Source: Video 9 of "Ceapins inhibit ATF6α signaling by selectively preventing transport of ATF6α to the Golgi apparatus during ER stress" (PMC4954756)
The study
ATF6α is a transmembrane protein of the endoplasmic reticulum (ER) that acts as an ER stress sensor. The authors use Ceapins, small molecules found in a screen as inhibitors of ATF6α signalling, and image tagged ATF6α in human cells to learn how these compounds act.

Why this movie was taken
It is part of a washout experiment; companion movies show vehicle (DMSO) and another analog, Ceapin-A1. Live human U2-OS osteosarcoma cells stably express GFP-ATF6α at low level (single greyscale channel; brightness reports GFP-ATF6α). No ER stressor is stated for this movie. Ceapin-A7 (1 µM) is added just after the frame marked 0 min; about 17 min after addition the cells are washed once with PBS and given fresh medium without compound. Spinning disk confocal, 37 °C, one frame per minute; the printed clock runs from -4 to 55 min. One panel; no scale bar in the frames shown.

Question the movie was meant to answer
Does the distribution of GFP-ATF6α in the cells change over the course of compound addition and removal, and if so, when and how?

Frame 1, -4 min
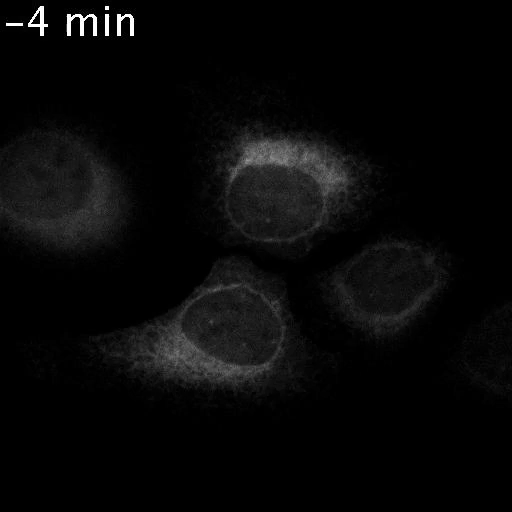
In these resting U2-OS cells, GFP-ATF6α is spread through the ER membrane, as expected of a stress sensor waiting in its home compartment. It forms a fine meshwork that is densest beside the nucleus, and a thin rim around it, because the outer nuclear membrane is continuous with the ER. From other work, ATF6α spans the membrane once, with a stress-sensing domain in the lumen and a transcription factor domain in the cytosol. When misfolded proteins accumulate, it leaves in COPII vesicles for the Golgi, where the proteases S1P and S2P release the cytosolic fragment, which enters the nucleus and switches on chaperone genes.

Ceapins inhibit this pathway, and a block could act on ER exit, Golgi cleavage or later steps. Adding and then removing Ceapin-A7 tests whether the compound itself moves ATF6α, and whether any move reverses.

At 4 min before the reference frame, I see no bright cytoplasmic clusters and no obvious Golgi-like accumulation, though a Golgi pool could hide in the dense juxtanuclear signal. The nuclei are dimmer than the nearby ER, with a faint haze and a few tiny dots; the haze may be a little cleaved fragment or out-of-focus light. Brightness differs between cells, probably through expression level and focal plane.

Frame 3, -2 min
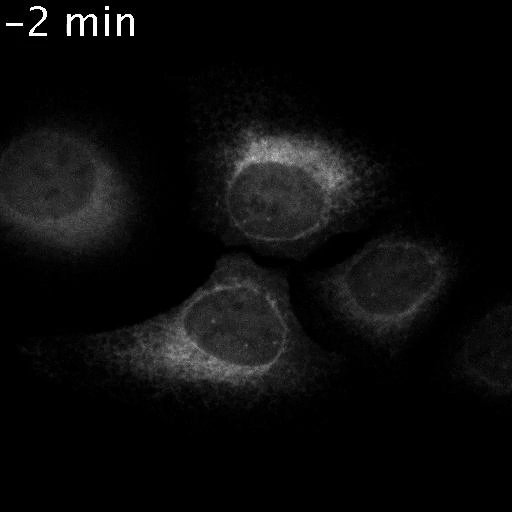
Before any compound, the resting cells keep GFP-ATF6α in the ER. Over these two minutes the meshwork and nuclear rim hold the same pattern, and no cytoplasmic clusters form. This is the steady state expected of an unstressed sensor, and a baseline against which any later clustering can be judged. ER, nuclei and the thin cell periphery all become brighter in one step between -3 and -2 min, by roughly a third to a half and in every cell at once. A similar jump at the third frame of the companion vehicle and Ceapin-A1 washout movies points to a changed imaging setting, not new protein, traffic or focus.

With the brighter image, darker patches in the nuclear haze, probably nucleoli, are easier to see in several cells. This suggests that at least part of the haze comes from the nucleoplasm, which favours some cleaved GFP-tagged fragment, though autofluorescence remains possible. A few tiny nuclear dots stay in place, so they are probably stable structures, such as nuclear bodies or envelope folds, rather than moving vesicles.

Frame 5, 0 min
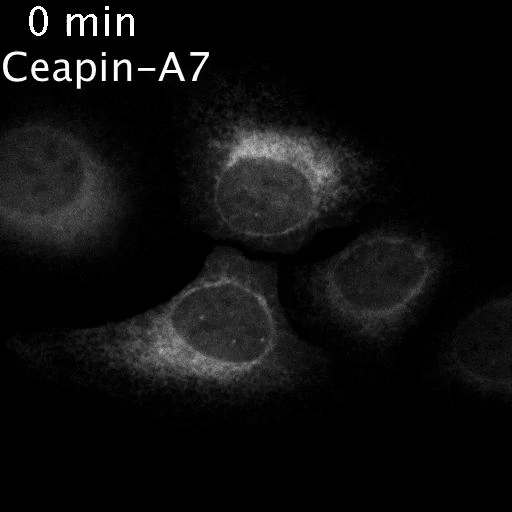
GFP-ATF6α is still in its resting, ER-wide distribution, and this is the last look at it before the drug acts. The label names Ceapin-A7, but the compound goes in just after this frame, so nothing here can be a response to it. The meshwork beside the nuclei and the nuclear rims keep their pattern, and no cytoplasmic clusters or new Golgi-like pool appear. All the cells move together by the same small amount, which is a shift of the field rather than migration.

The three small dots in the nucleus of the elongated cell travel with that nucleus and keep their spacing, which supports stable nuclear or envelope structures. In its upper neighbour one dot has faded, probably by leaving the focal plane. These pre-existing dots must not be counted later as drug-induced clusters. The steady baseline means that unstressed cells do not cluster ATF6α on their own over these few minutes.

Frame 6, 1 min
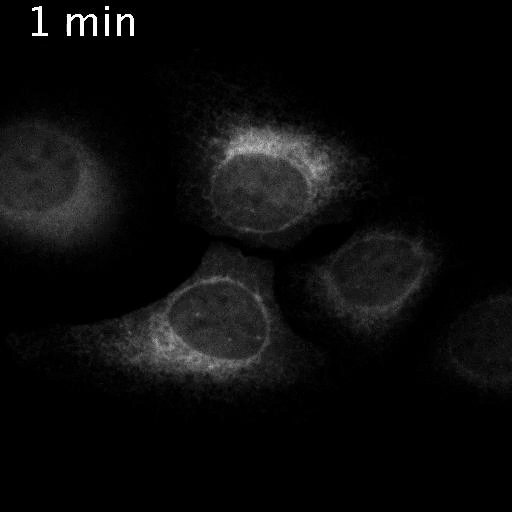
GFP-ATF6α still sits throughout the ER in this first frame after Ceapin-A7 went in, with no clear response yet. The dense meshwork beside the nuclei and the continuous nuclear rims persist, and no bright clusters stand out in the cytoplasm. In the elongated cell the ER next to the nucleus looks slightly more strand-like, with a few brighter patches. Its rim and thin periphery also look clearer, and all the cells have shifted together, so a small focus change after the addition explains this better than ATF6α gathering.

The three nuclear dots keep their arrangement, so they still belong to the baseline. With at most a minute of exposure, the compound may still be mixing, crossing the plasma membrane and reaching its target. The lack of change therefore says only that ATF6α is not visibly relocated at once, and that adding the compound did not itself disrupt the ER. It does not yet say where Ceapin blocks the pathway.

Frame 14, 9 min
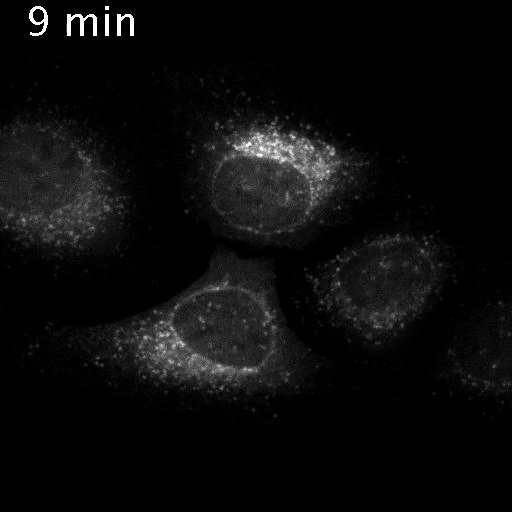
Ceapin-A7 has gathered GFP-ATF6α from the continuous ER meshwork into many small foci. Grains appear by 2 min, most clearly in the two brightest cells, and every cell, including the dimmer ones, is punctate by 3 min. From 5 to 9 min the pattern changes little except in the left-hand cell, where foci keep sharpening, so most of the shift takes only a few minutes. The total signal does not rise as smooth ER gives way to foci, which points to existing protein being regrouped; other work reports that Ceapin foci need no new protein synthesis [PMC6588346].

The foci lie beside the nucleus and out to the periphery, and the brightest cell's nuclear rim turns fainter and beaded. This argues against transport to one Golgi pool and suggests capture within or against ER membrane. New dots over the nuclei join the baseline ones, probably on the envelope above or below.

Later work showed that Ceapin-A7 tethers ATF6α's cytosolic part to the peroxisomal protein ABCD3, keeping it out of COPII traffic [PMC6588346]. Such tethering fits these scattered foci, but no peroxisome marker tests it here.

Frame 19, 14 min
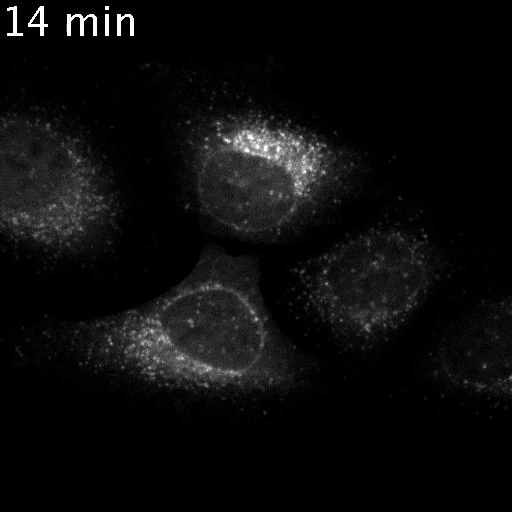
With Ceapin-A7 still present, GFP-ATF6α stays clustered, and the response is close to a plateau. Foci remain in every cell, beside the nucleus and out to the periphery. In the brightest and elongated cells the contrast of the foci has not changed since about 6 min, while in the dimmer left-hand cell and right-hand neighbour it has crept up slightly since 9 min. This may mean that the last diffuse ATF6α in these cells is still slowly joining foci, though a small focus change could contribute.

Not all ATF6α is captured: the elongated cell keeps a nearly continuous nuclear rim and a faint, smooth signal in its thin neck, so its rim is only partly beaded. Many cytoplasmic foci change position between minutes, so they are probably mobile, but one-minute sampling cannot follow each one. They do not converge on a single Golgi-like body, and the nuclear haze does not rise, so nothing here suggests release of the cleaved fragment. This persistent clustered state is the reference for the coming washout.

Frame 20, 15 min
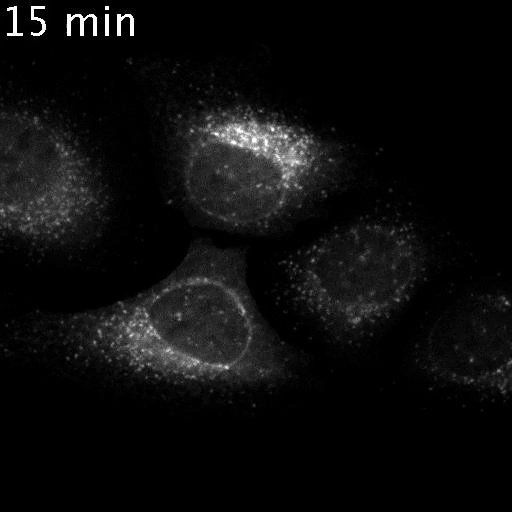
GFP-ATF6α remains clustered, with no sign of release, as expected while Ceapin-A7 is still present. Foci persist in every cell, both in the crowded region beside the nucleus and scattered at the periphery. All the cells shift together by about the same distance, so this is a movement of the field, not migration.

In the brightest cell the juxtanuclear foci look slightly finer and less separated, and in the elongated cell the nuclear rim looks a little broader and smoother. Both could mimic ATF6α returning to continuous ER membrane, but the dip in the contrast of the foci is only a few percent and is not shared by the elongated cell, so a small focus change accompanying the field shift is more likely. The nuclear haze does not clearly rise and no Golgi-like body forms, so the clustered state holds.

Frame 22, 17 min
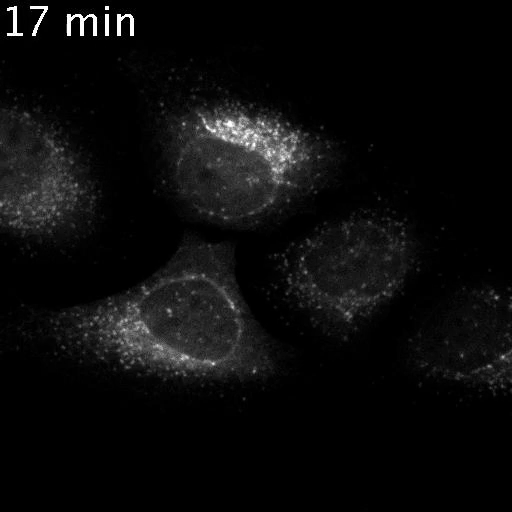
GFP-ATF6α stays clustered at 17 min after addition, with no return to continuous ER membrane. Foci persist in every cell, beside the nucleus and out to the periphery, and their contrast is as strong as at any time since the drug went in. No wash caption has appeared on the frames, so Ceapin-A7 is most likely still in the medium and this persistence says nothing yet about reversibility. The whole field shifts between 16 and 17 min, as it already did at 14 and 15 min, so the shift does not mark a medium change.

In the brightest cell, the nuclear rim looks smoother on one side at 16 min, then fainter and beaded again at 17 min. Such flicker probably reflects focus, so only a sustained refilling of the rim would be convincing evidence of release. A short curved line now borders its juxtanuclear foci, perhaps an ER sheet edge or envelope fold still holding ATF6α. No compact Golgi-like body forms and the nuclear haze does not clearly rise.

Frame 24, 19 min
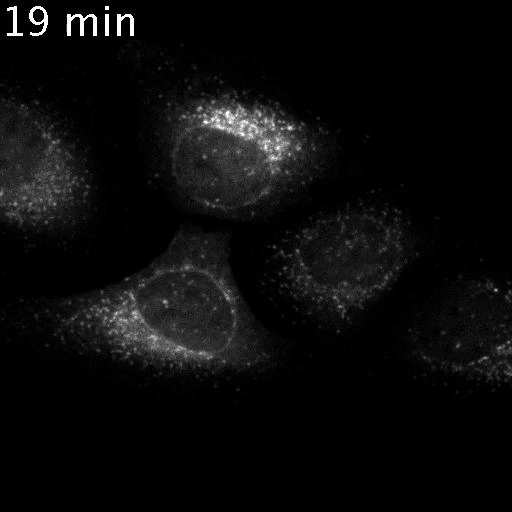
GFP-ATF6α stays clustered at 19 min, and the foci are at their sharpest in the brightest cell and its right-hand neighbour, so nothing has begun to disperse. Foci persist in every cell, beside the nucleus and out to the periphery. With no wash caption yet printed, this is most simply the plateau of continued Ceapin-A7 exposure. In the brightest cell the nuclear rim looks more continuous on one side at 18 and 19 min but stays beaded elsewhere. The elongated cell's rim instead becomes slightly fainter and grainier at 19 min. Release of ATF6α should refill both rims, so these opposite changes more likely reflect small differences in focus.

The short curved line beside the brightest cell's foci is gone by 18 min, so it was a transient or briefly in-focus membrane feature, not a lasting reservoir of ATF6α.

No compact Golgi-like pool or clear rise in nuclear haze appears, so captured ATF6α is neither transported nor cleaved to a visible extent.

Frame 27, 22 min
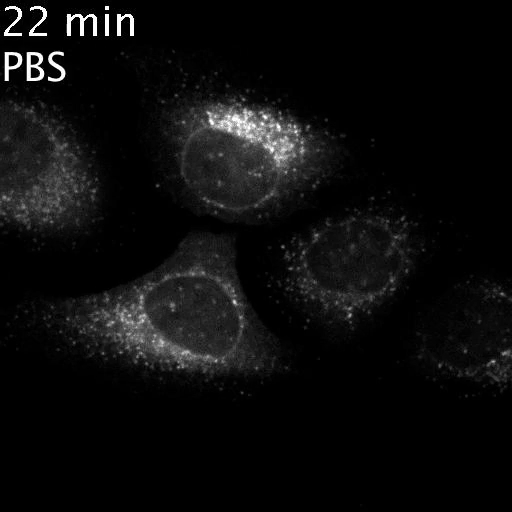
GFP-ATF6α is still held in foci as the PBS caption appears at 22 min, so the wash starts here and no response to drug removal can be read yet. Foci persist beside the nuclei and at the periphery in every cell.

The brightest cell's rim is faint at 20 min, then clearer and smoother at 21 to 22 min, while its juxtanuclear foci look more merged. At 22 min the rims of the elongated cell and its right-hand neighbour are also well defined. This could be ATF6α starting to return to continuous ER, but the haze over the nuclei drops in every cell in this same frame and the foci stand out more strongly in the right-hand neighbour, which release would not cause. A lower background, perhaps because clear PBS has replaced the medium, or a focus change explains it better. Sustained rim filling with loss of peripheral foci would mark true release. No Golgi-like pool or nuclear rise appears.

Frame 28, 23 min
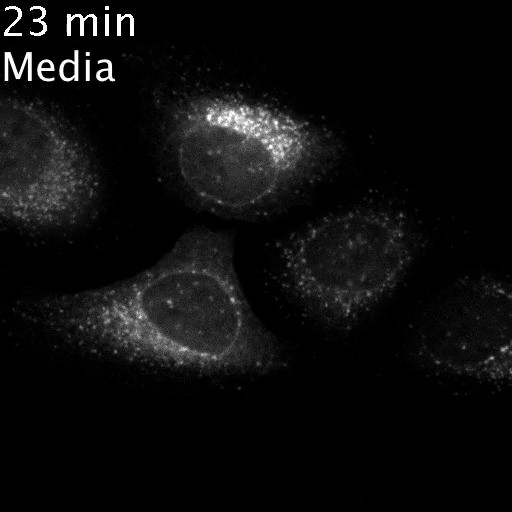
GFP-ATF6α stays clustered as the caption changes to fresh medium, so the brief PBS rinse has not visibly released it. Foci persist in every cell, from the juxtanuclear crowd to the periphery. In the brightest cell the foci are marginally softer than during the drug plateau, while in the elongated cell, the left-hand cell and the right-hand neighbour they are about as distinct as before the rinse. The brightest cell's nuclear rim is fainter and more beaded, and the right-hand neighbour's is also less distinct. The rim sharpening at 22 min was therefore not sustained, which weakens the idea that ATF6α was starting to return to continuous ER.

Removing Ceapin-A7 from the medium does not clear it from the cells at once: it must still come off its target and diffuse out of the membranes and cytosol. About a minute of washout is probably too short to judge reversibility. No compact Golgi-like pool forms and the nuclear haze returns only to its level before the rinse, so resumed transport or cleavage is not evident. This frame is the starting point for recovery.

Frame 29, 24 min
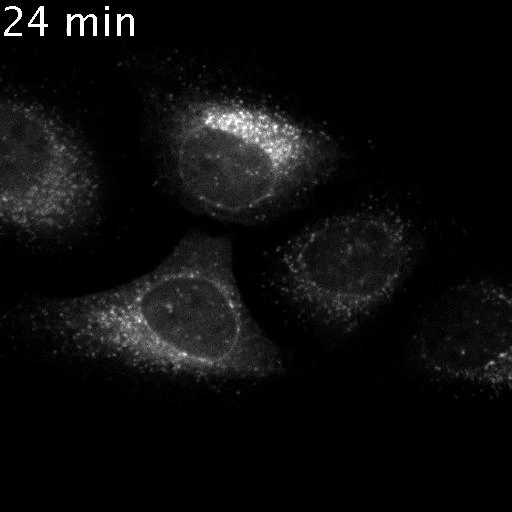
Some GFP-ATF6α may now be starting to leave its foci, one to two minutes after the rinse. Foci lose contrast in the brightest cell, the elongated cell, the left-hand cell and the right-hand neighbour together, by about 6 to 8 percent in this one minute, and in the two brightest cells they are now less distinct than at any time since about 3 min after the drug went in. Short strand-like pieces show at the left-hand cell's lower edge, a faint smooth signal shows beside the brightest cell's nucleus, and its rim gains a little signal. If Ceapin-A7 is leaving its binding sites, freed ATF6α should diffuse back through the ER membrane in this way.

The drop is small and one minute old, so a focus change could still explain it, although the overall signal has not dimmed. Peripheral foci persist in every cell, and the cell at the right edge keeps bright clusters. No compact Golgi-like pool or clear nuclear rise appears, so nothing suggests that any freed ATF6α is being transported or cleaved.

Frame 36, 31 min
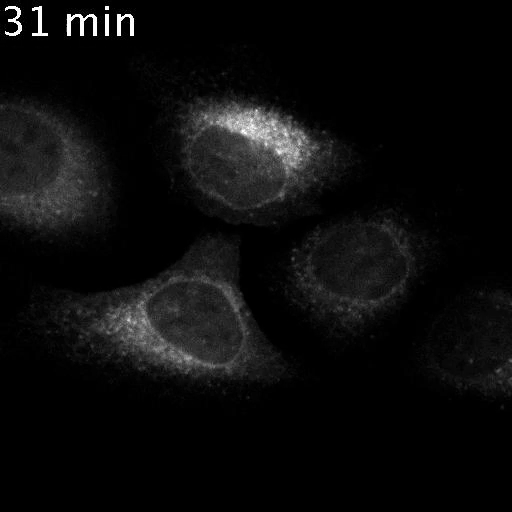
Washing out Ceapin-A7 is now releasing GFP-ATF6α from its foci back into continuous ER. The softening continues minute by minute in every cell: discrete foci are still visible at 25 to 26 min, but by 26 to 28 min, about 4 to 5 min after the rinse, they have lost roughly half of their contrast. By 31 min most peripheral foci and most dots over the nuclei have faded. The juxtanuclear crowds become finer and smoother, and the nuclear rims become more even, including a visible rim in the left-hand cell. A focus drift may add some blur, but it would not so readily fill the rims while foci disappear over several minutes in every cell. The hint at 24 min therefore now looks like the start of a real reversal.

Most likely the compound is leaving its target and the cells, the tethers fall apart, and freed ATF6α diffuses through the ER membrane. Refilling of rims, with no fall in total signal, argues against simple destruction of clustered protein. Dispersal is incomplete: grains remain beside the nuclei, and the cell at the right edge keeps some bright foci. No compact Golgi-like pool or clear nuclear rise appears, so released ATF6α seems to return to its resting compartment rather than being activated.

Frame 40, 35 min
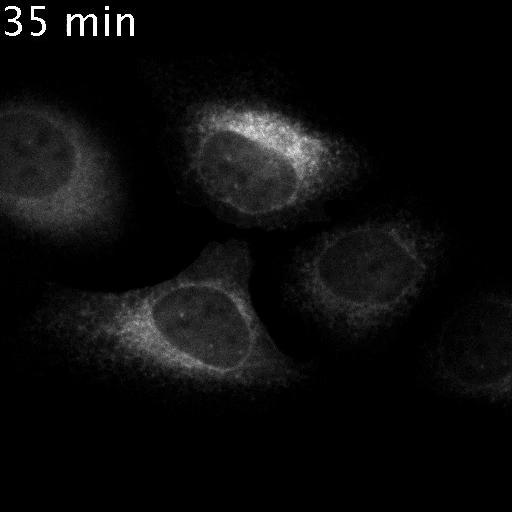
GFP-ATF6α has now largely returned to continuous ER, about 12 min after the rinse. Between 31 and 33 min the remaining grains beside the nuclei soften, and by 34 to 35 min the brightest cell's juxtanuclear crowd has become a fine meshwork. The right-hand neighbour loses its peripheral foci, leaving a weak network. Rims and small nuclear dots stay sharp in the brightest and elongated cells, so defocus cannot explain the lost foci there. The elongated cell's surviving dots are probably the baseline ones, which would make them independent of Ceapin.

Release takes longer than the few minutes needed for clustering, probably because Ceapin-A7 must leave both its target and the cell. The reversal suggests the compound must stay bound to hold ATF6α in foci. No compact Golgi-like pool or clear nuclear rise appears, so the freed sensor seems to go back to waiting in the ER. The right-edge cell is harder to judge, because the field shift carries its bright clusters toward or past the border.

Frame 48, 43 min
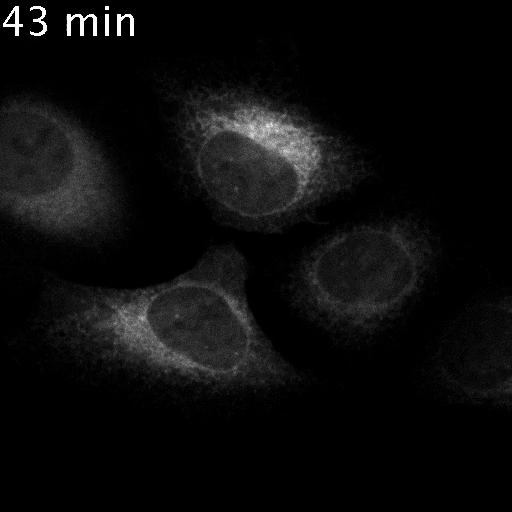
GFP-ATF6α holds steady in continuous ER over these eight minutes, its return from the foci having been essentially complete by 35 to 36 min. About 20 min after the rinse the cells again resemble their resting state: the graininess of the signal is back at or close to its level before the drug and no longer falls appreciably. In the brightest cell the juxtanuclear signal is a fine network, its nuclear rim looks thin and even, and by 43 min separate ER strands can be followed into the periphery. The crispness at 43 min is probably partly better focus, but sharper focus should have made any surviving foci more obvious, and none stand out.

The elongated cell and its right-hand neighbour keep continuous rims and meshwork without re-clustering, so the release is stable, probably because little Ceapin-A7 remains bound. The left-hand cell lies partly out of focus, as it did before the drug, but its signal is as smooth as it was then. The few nuclear dots persist, as expected if they are independent of the compound.

No compact Golgi-like body forms and the nuclear haze does not rise, so freed ATF6α shows no visible burst of transport or cleavage. Whether it can again respond to stress is not tested here.

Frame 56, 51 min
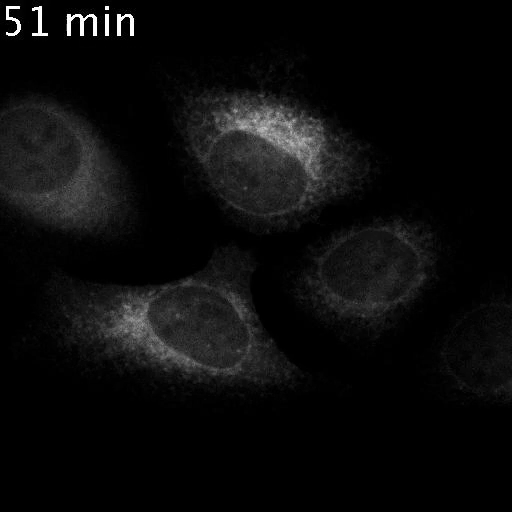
GFP-ATF6α stays in continuous ER through about 28 min after the rinse, so its release from the foci is lasting. The brightest cell, the elongated cell and its right-hand neighbour keep their nuclear rims and juxtanuclear meshwork, and the discrete foci seen under Ceapin-A7 do not return.

In the brightest cell the meshwork looks somewhat grainier by 51 min, and its peripheral strands are harder to follow than at 43 min. A slightly different focal plane probably explains this, since the rim also looks fainter. Slight re-clustering is less likely, because no compound has been added back and no separate bright foci form.

The right-edge cell, hard to judge at 35 min, now shows a faint rim and weak surrounding ER without its earlier bright clusters in the part visible, so it has probably recovered too. No compact Golgi-like pool or clear nuclear rise appears, which still gives no sign that the freed sensor is being activated.

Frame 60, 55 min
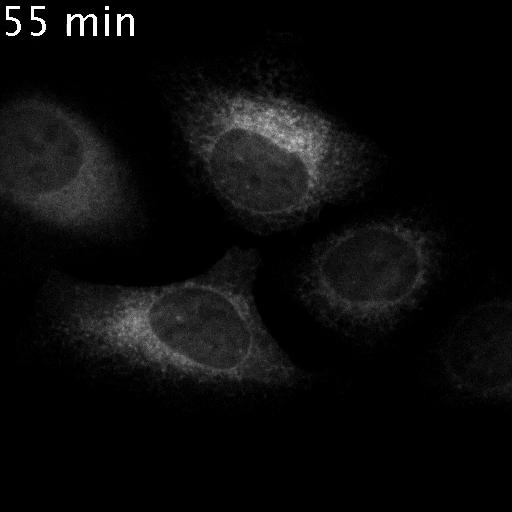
GFP-ATF6α holds steady in continuous ER to the end of the movie, about 32 min after the rinse, with no visible move back into foci. In the brightest cell the juxtanuclear meshwork and peripheral strands vary a little from minute to minute, and the network is again easy to follow at 54 to 55 min. The graininess at 51 min therefore did not progress, which supports a focus difference over re-clustering. The elongated cell and its right-hand neighbour keep their rims and meshwork, and the left-hand cell, though partly out of focus as at the start, stays smooth.

Across the movie, ATF6α clustered within minutes of adding Ceapin-A7. After its removal the foci lost half their contrast in about 4 to 5 min and were essentially gone by 12 to 13 min. Holding ATF6α in foci therefore seems to need continued compound, as expected of a reversible tether, though the tether itself is not shown here. No Golgi-like pool or nuclear rise follows release, probably because no stressor was driving ER exit. Whether the freed sensor still works would need a stress test.

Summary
ATF6α waits in the ER membrane until stress lets it travel to the Golgi for cleavage. From -4 to 0 min, GFP-ATF6α shows this resting state in unstressed cells: a fine meshwork beside the nucleus and smooth nuclear rims. After Ceapin-A7 addition it gathers into foci, grainy by 2 min and punctate in every cell by 3 min, with no rise in total signal; other work found that no new protein synthesis is needed [PMC6588346]. The foci persist through 23 min, spread from the juxtanuclear region to the periphery, with no Golgi-like pool. The printed captions put the PBS rinse at 22 min and fresh medium at 23 min. Foci begin to soften at about 24 min, lose half their contrast by 26 to 28 min and are essentially gone by 35 to 36 min; the restored meshwork and rims last to 55 min. Later work showed that Ceapin tethers ATF6α to peroxisomal ABCD3 [PMC6588346]. Reversible tethering fits this behaviour, but no peroxisome marker tests it here.

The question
Yes: GFP-ATF6α moves from continuous ER into scattered foci within about 2 to 5 min of Ceapin-A7 addition, then returns over roughly 12 to 13 min after the rinse. Compare -4 min (ER) with 9 and 19 min (foci), 31 min (partial dispersal) and 55 min (ER). The companion movies support the compound as the cause: vehicle addition and washout gives no foci, and with Ceapin-A7 left in place foci last beyond two hours, so they do not disperse by themselves. Focus variation blurs the timing by a minute or so, and the captions place the wash later than the stated 17 min. The movie does not show what the foci are, or whether released ATF6α can still signal. In the companion stressor movie a Golgi-like pool and then a nuclear rise are plain to see, so their absence here is meaningful.

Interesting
1. Dispersal is slower than clustering, and slower than in the companion Ceapin-A1 washout, where most foci vanish within about 3 to 4 min of the rinse. ER refilling itself can therefore be fast, and slow unbinding or slow cell clearance of Ceapin-A7, which is about ten times more potent [PMC4954757], probably sets the pace. I am fairly sure of the difference, not its cause, since the doses may differ. Measure intracellular drug after washout, and vary dose and number of washes.

2. Capture looks incomplete: at 9 and 19 min the elongated cell keeps a nearly continuous rim and a smooth signal in its thin neck. A shortage of partner is a weak explanation in general, since ABCD3 is reported to be about ten times more abundant than ATF6 and so probably not saturated [PMC6588346]; some ATF6α may be out of reach of peroxisomes, or out-of-focus light or autofluorescence may contribute. Moderately sure. Use photobleaching, and vary ATF6α and ABCD3 levels alongside a general ER marker.

3. Many dots appear over the nuclei with the drug and are mostly gone by 31 min, while a few baseline dots persist to the end at the same places in the nucleus. Two populations may exist: drug-induced foci at or near the envelope, and stable nuclear or envelope structures. Moderately sure of two behaviours, unsure of location. Take z-stacks with envelope, peroxisome and nuclear-body markers.

